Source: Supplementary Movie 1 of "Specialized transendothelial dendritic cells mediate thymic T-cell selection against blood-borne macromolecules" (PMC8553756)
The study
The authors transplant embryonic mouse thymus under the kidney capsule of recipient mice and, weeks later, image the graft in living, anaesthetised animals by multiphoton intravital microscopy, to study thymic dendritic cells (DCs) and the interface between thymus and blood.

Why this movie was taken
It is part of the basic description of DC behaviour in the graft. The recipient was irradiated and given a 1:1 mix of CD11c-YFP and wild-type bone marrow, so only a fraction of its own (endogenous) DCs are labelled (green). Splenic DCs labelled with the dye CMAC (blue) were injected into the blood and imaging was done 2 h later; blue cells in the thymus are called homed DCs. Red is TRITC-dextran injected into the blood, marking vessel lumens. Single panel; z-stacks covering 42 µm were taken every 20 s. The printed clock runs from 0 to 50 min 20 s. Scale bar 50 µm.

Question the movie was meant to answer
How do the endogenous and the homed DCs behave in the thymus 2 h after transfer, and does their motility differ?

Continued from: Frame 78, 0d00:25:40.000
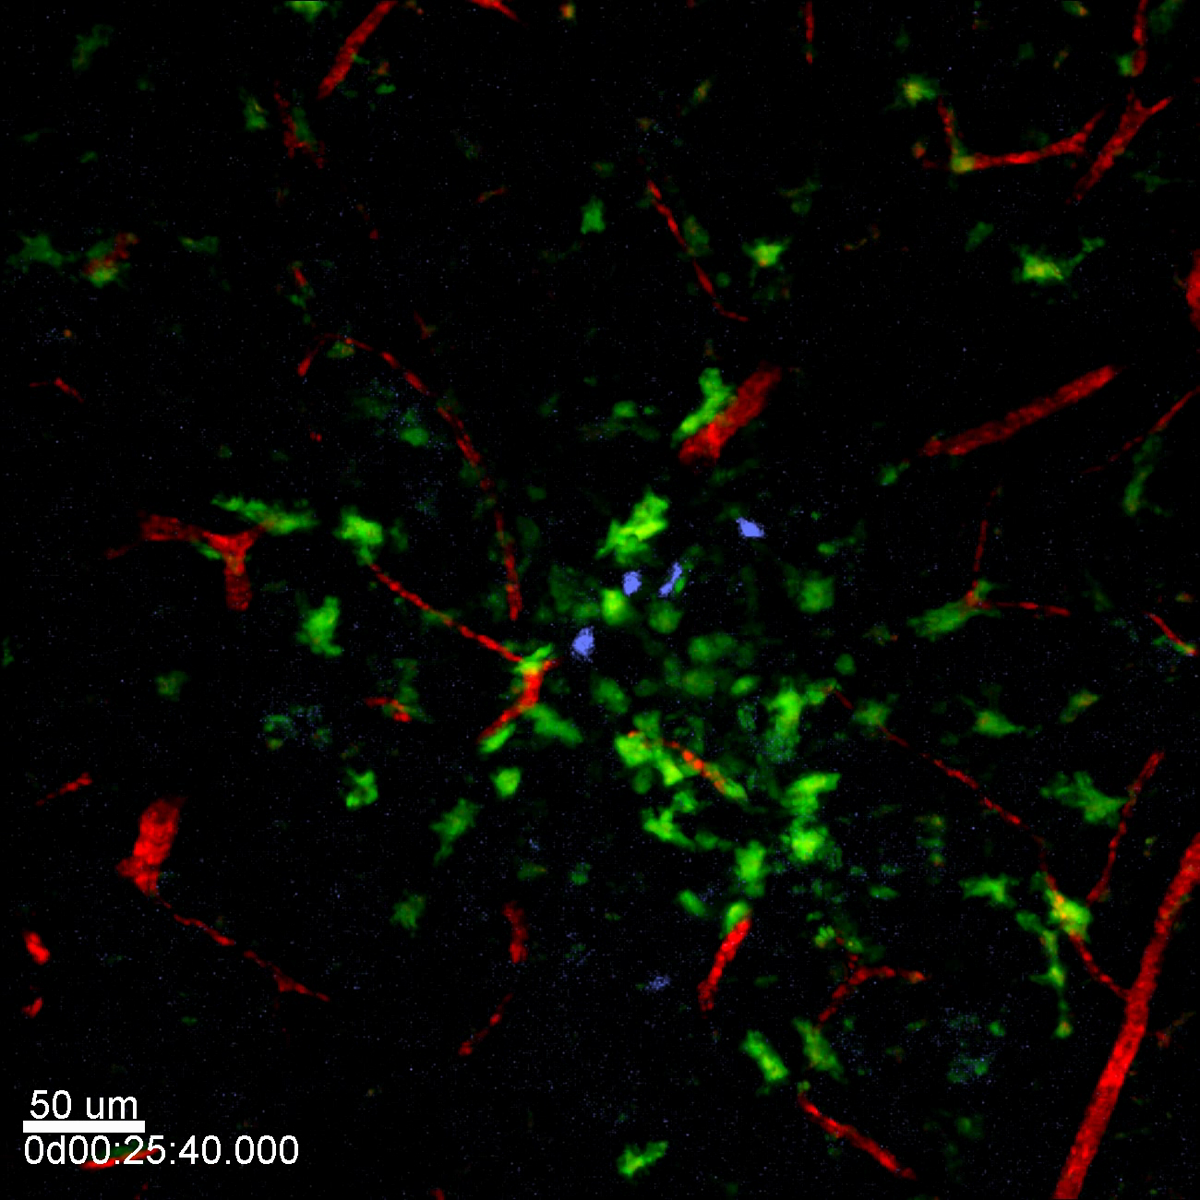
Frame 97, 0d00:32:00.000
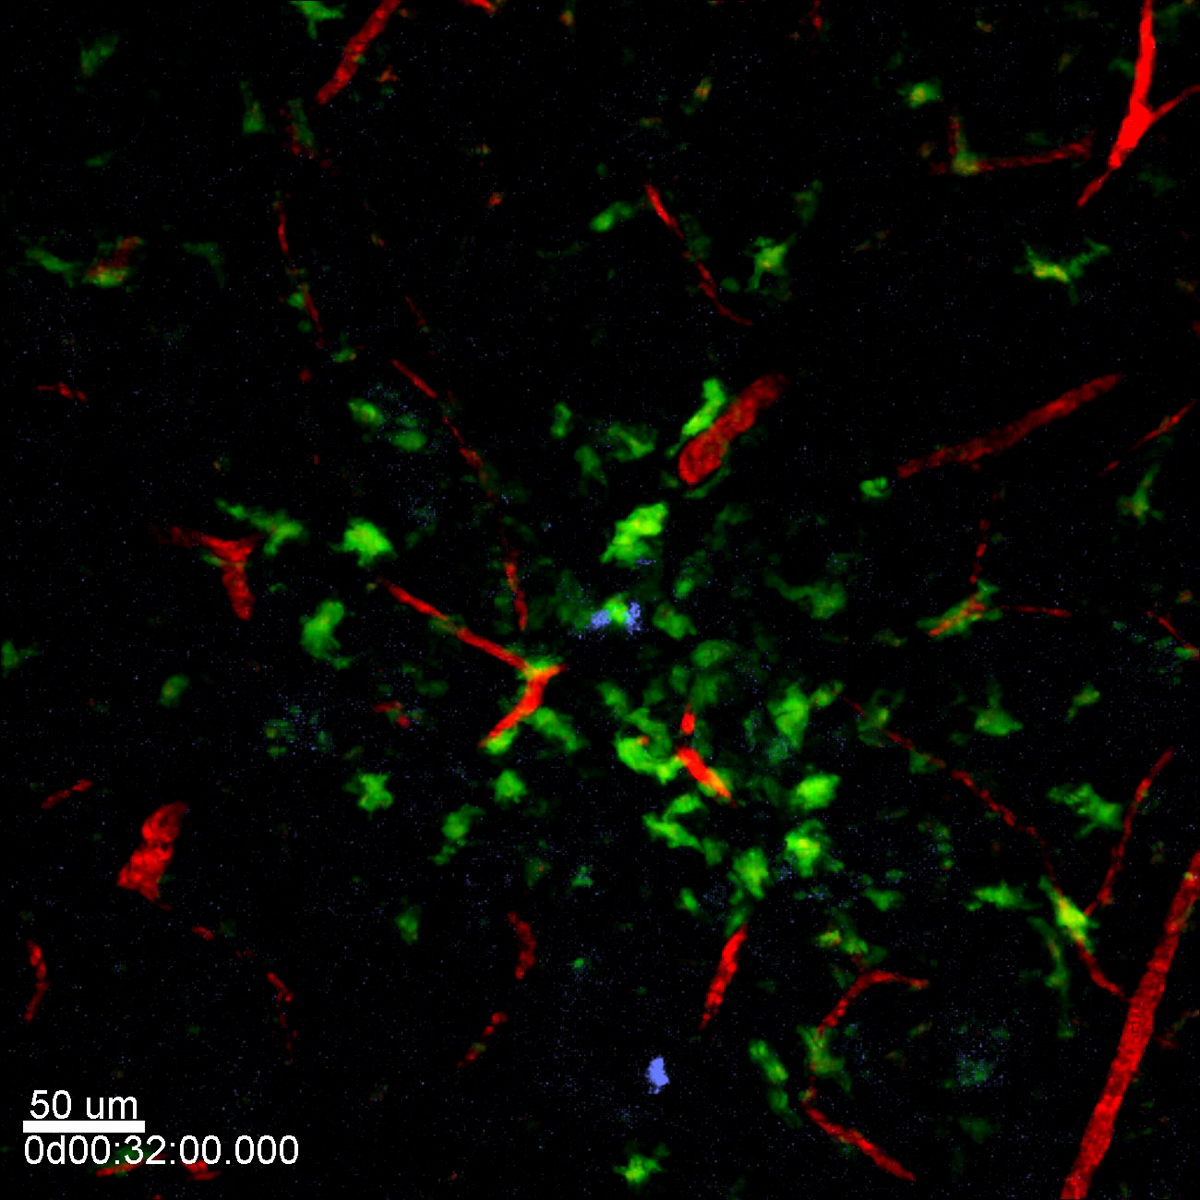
Homed DCs renew their probable contact with the bright YFP cell while another newcomer migrates through a separate region. The DC that had turned toward the capillary fork reverses, stretches out and reaches the bright cell by about 27.7 min, some 10 µm back. By 28.7 min it lines up with two other homed DCs there. CMAC and YFP signals overlap around 30–31 min, but two CMAC-labelled bodies then flank the bright cell, so stacking or close contact is likelier than uptake or fusion; individual identities are uncertain after this crowding.

The DC that came from the thin capillary fades to a trace by 30 min, and one of the other homed DCs thins to a trace, probably through depth change. The distant faint CMAC signal proves to be a motile DC: it brightens, then travels about 30–35 µm, mostly after 28.7 min.

Repeated returns weaken the earlier case against a local attractant or adhesive niche, although confined wandering could also produce them. Most endogenous DCs still remodel in place, reinforcing the motility difference.

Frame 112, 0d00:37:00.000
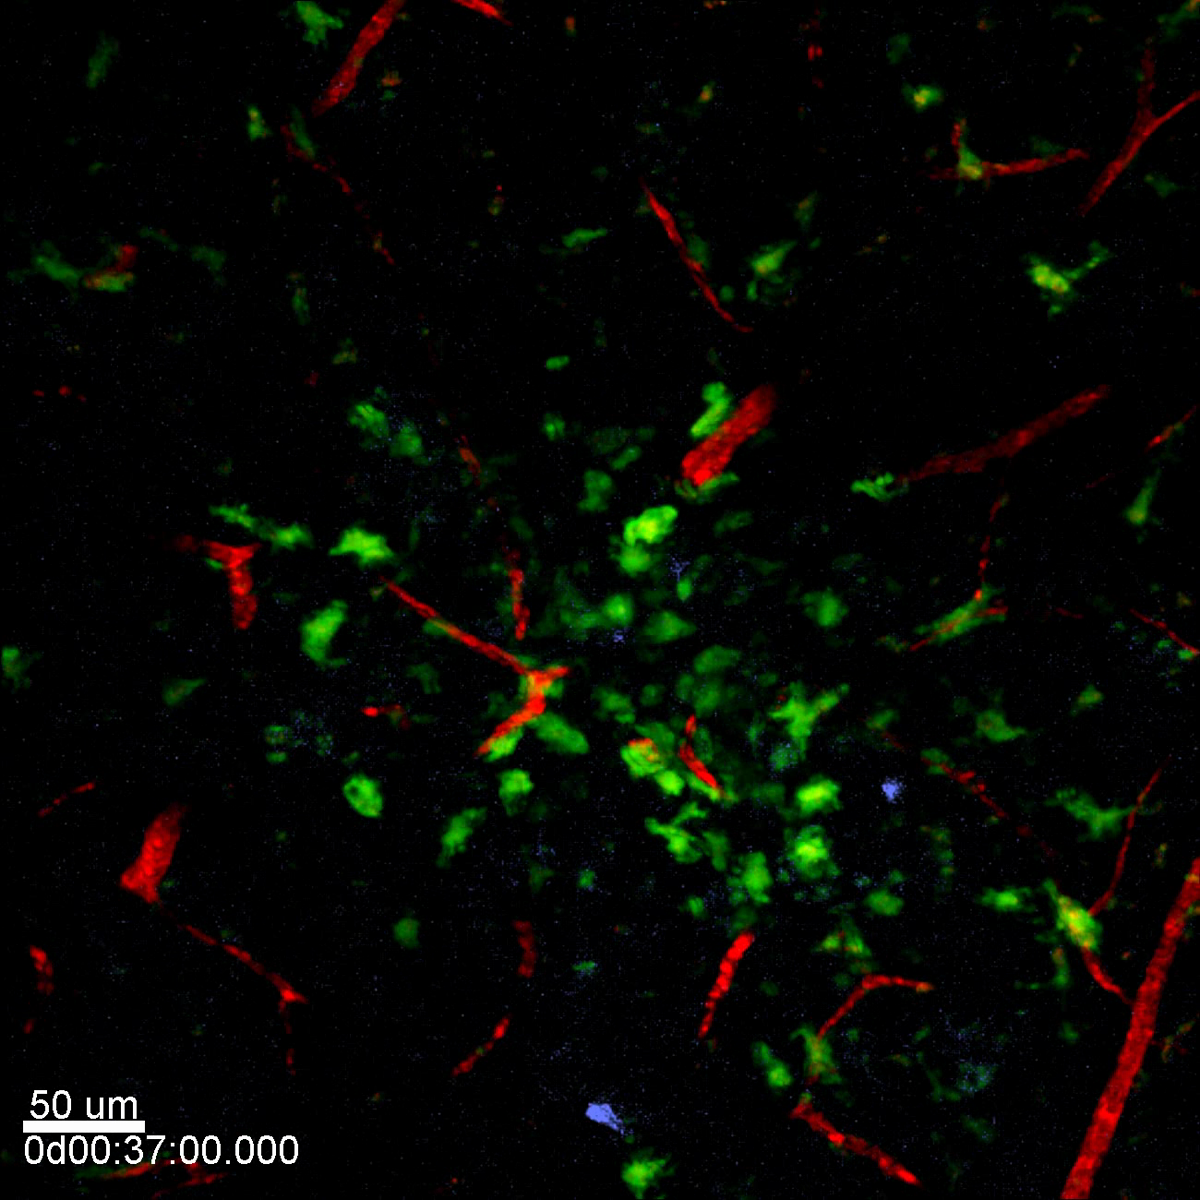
Homed DCs break up their cluster around the central YFP cell while others travel or come into view elsewhere. The two flanking DCs stay until about 33 min; one then fades, and the other slips to the YFP cell's far side, lingers and dwindles to a trace by 37 min. With only weak CMAC signals left nearby, the contact appears to end through DCs moving out of depth. A small depth shift of the tissue could contribute, since a peripheral vessel branch dims sharply around 34 min.

The distant homed DC approaches another YFP cell at about 8 µm/min, then slows, turns and elongates alongside it from about 34.7 to 36 min, leaving an apparent gap of roughly 5–8 µm. It then moves away by about 15 µm in the last minute, netting nearly 30 µm. Slowing beside a DC without visible touching could be a short inspection through fine processes or a change of course unrelated to that cell. Another homed DC appears after 36 min at the cluster's edge; blood entry is not shown.

Endogenous DCs mostly stay in place: one extends processes at a wide vessel's tip, and another rounds up. The motility difference persists.

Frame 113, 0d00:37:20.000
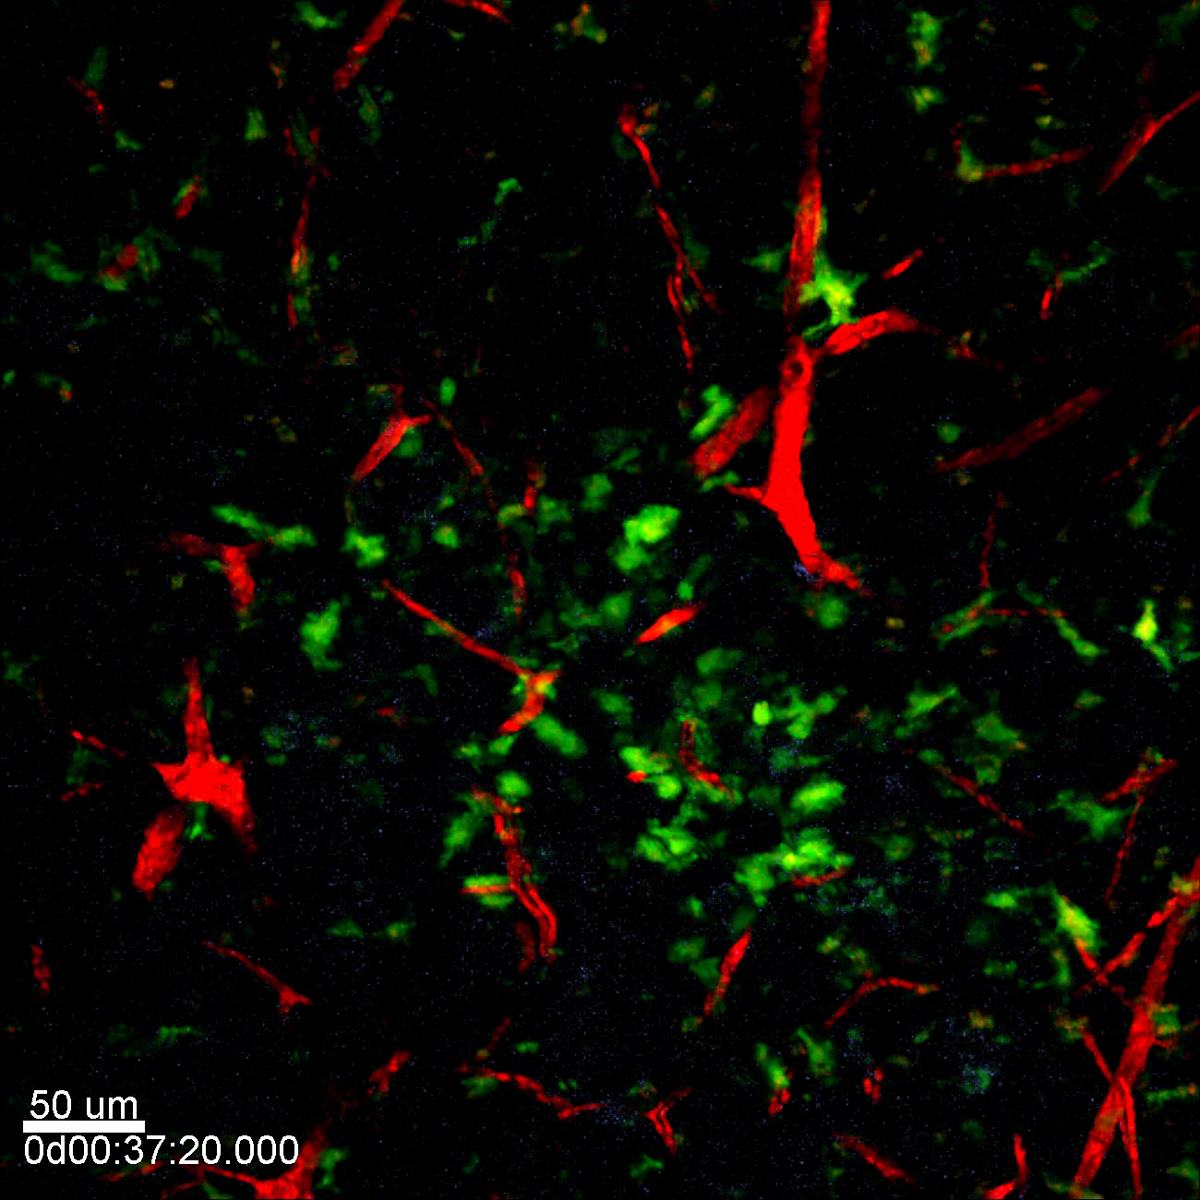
The homed DCs probably did not change behaviour here; the recording has instead moved to a different depth of the graft. Within one 20 s interval several wide, branching vessels and many YFP cells appear together while others vanish, too fast and too widespread for vessel growth or cell migration. Central YFP cells and the capillary fork persist in place, so the two depths overlap. The distinct homed DCs drop out together, most likely left outside the volume, with only a weak CMAC trace beside a wide vessel.

The new depth shows a richer blood supply, with dextran still sharply confined to lumens. A branched YFP DC nestles in a wide vessel's fork, a position that could favour sampling blood-borne antigen, though sampling is not shown.

A short vessel also appears within about 20 µm of where the last central CMAC traces lay. The earlier inference that DCs clear of visible lumens had probably left the blood is therefore weaker, because nearby vessels can lie outside the imaged depth.

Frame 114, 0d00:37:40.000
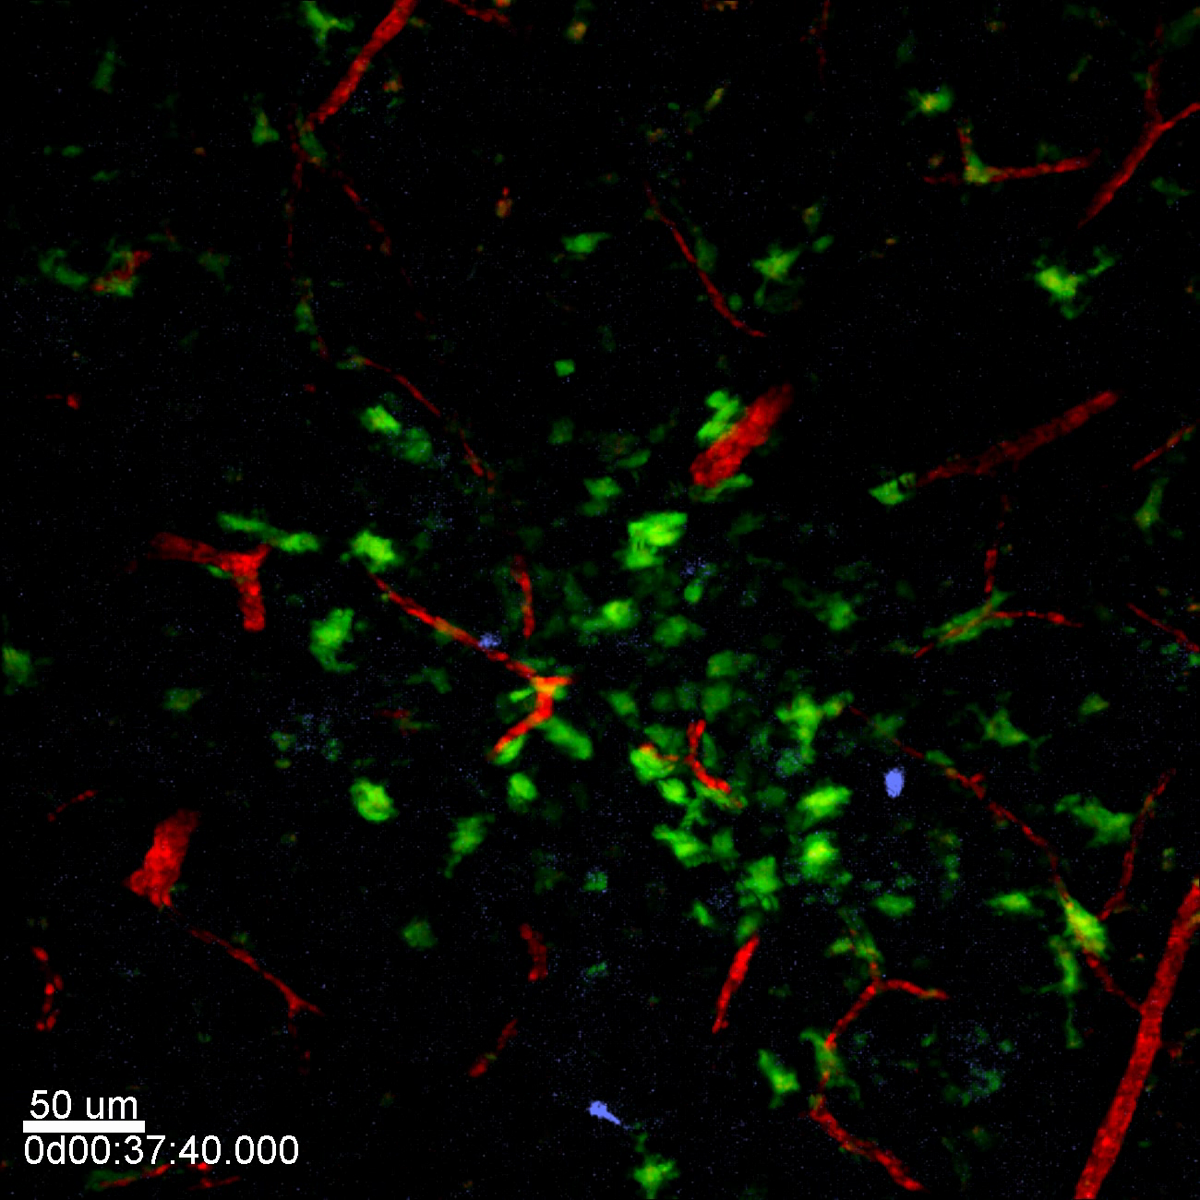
The graft returns to a depth with clearly labelled homed DCs, so the preceding change was a brief displacement, like the single-stack jump at 15.3 min. It affected a whole stack, so a transient movement of the animal or graft is likelier than one short breath. The wide branching trunk and the DC nestled in its fork vanish together within 20 s, while the central YFP cells and capillary fork remain, too coordinated a change for vessel closure or migration.

Two distinct homed DCs are visible again. One is compact beside the central YFP cluster; the other, far from it, is drawn out with a tapered process, a polarised shape consistent with crawling. A weaker CMAC signal lies along the capillary leading to the fork, but whether that cell is inside, outside or merely above the vessel is unresolved.

Their reappearance supports loss from the imaged volume, not death or sudden departure. No new entry or speed change can be inferred across this jump, and the caution about unseen nearby vessels stands.

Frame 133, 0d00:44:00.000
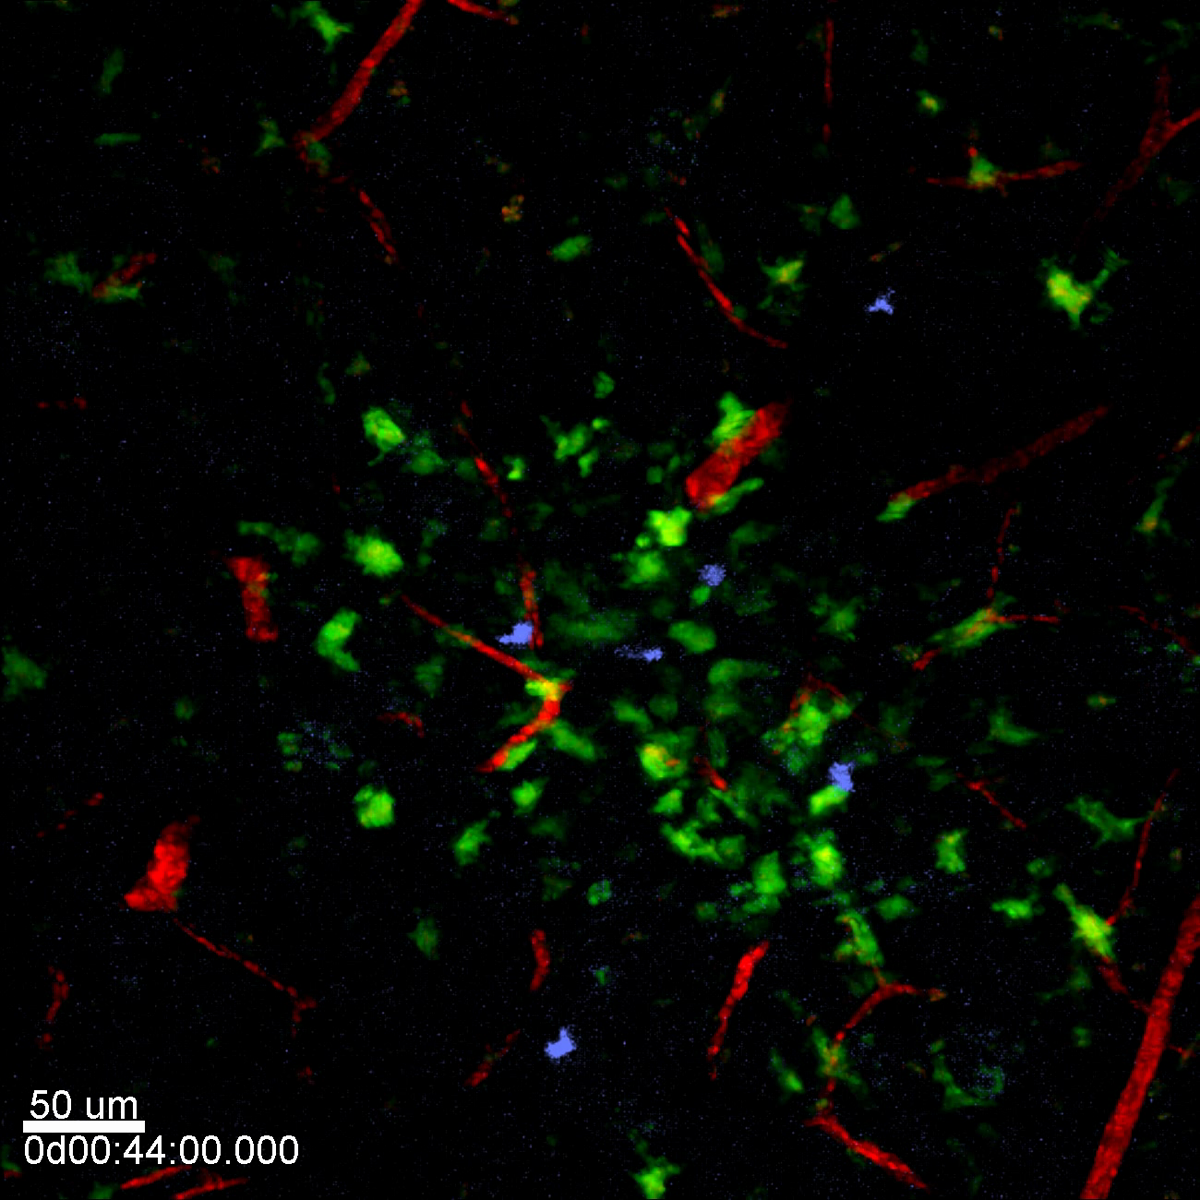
Homed DCs now divide between travelling and holding position, so greater motility describes some of them rather than a fixed property of every newcomer. The distant DC crawls in bursts: about 10 µm in the first minute or so, near standstill around 40–41.7 min, then about 20 µm at roughly 9 µm/min as it loses its tapered shape, netting some 35 µm. The compact DC at the cluster's edge creeps inward about 10 µm, sends out processes and pauses until about 40.7 min, then moves on, roughly 25 µm in all, ending against a YFP cell. That meeting fits a renewed adhesive stop, though its duration is unknown.

The weak DC over the capillary brightens, spreads and, after 42 min, shifts about 10 µm to lie between two capillaries. Its body now clears the lumen, favouring a perivascular position, but exit from blood is not demonstrated. Three other CMAC-labelled DCs brighten or come into view; two hardly move, while a thin, drawn-out one slides by up to 10 µm. Short vessels fade and appear at the same time, so a slow depth shift probably reveals some of these DCs.

Most endogenous DCs again reshape in place, including those gripping vessels.

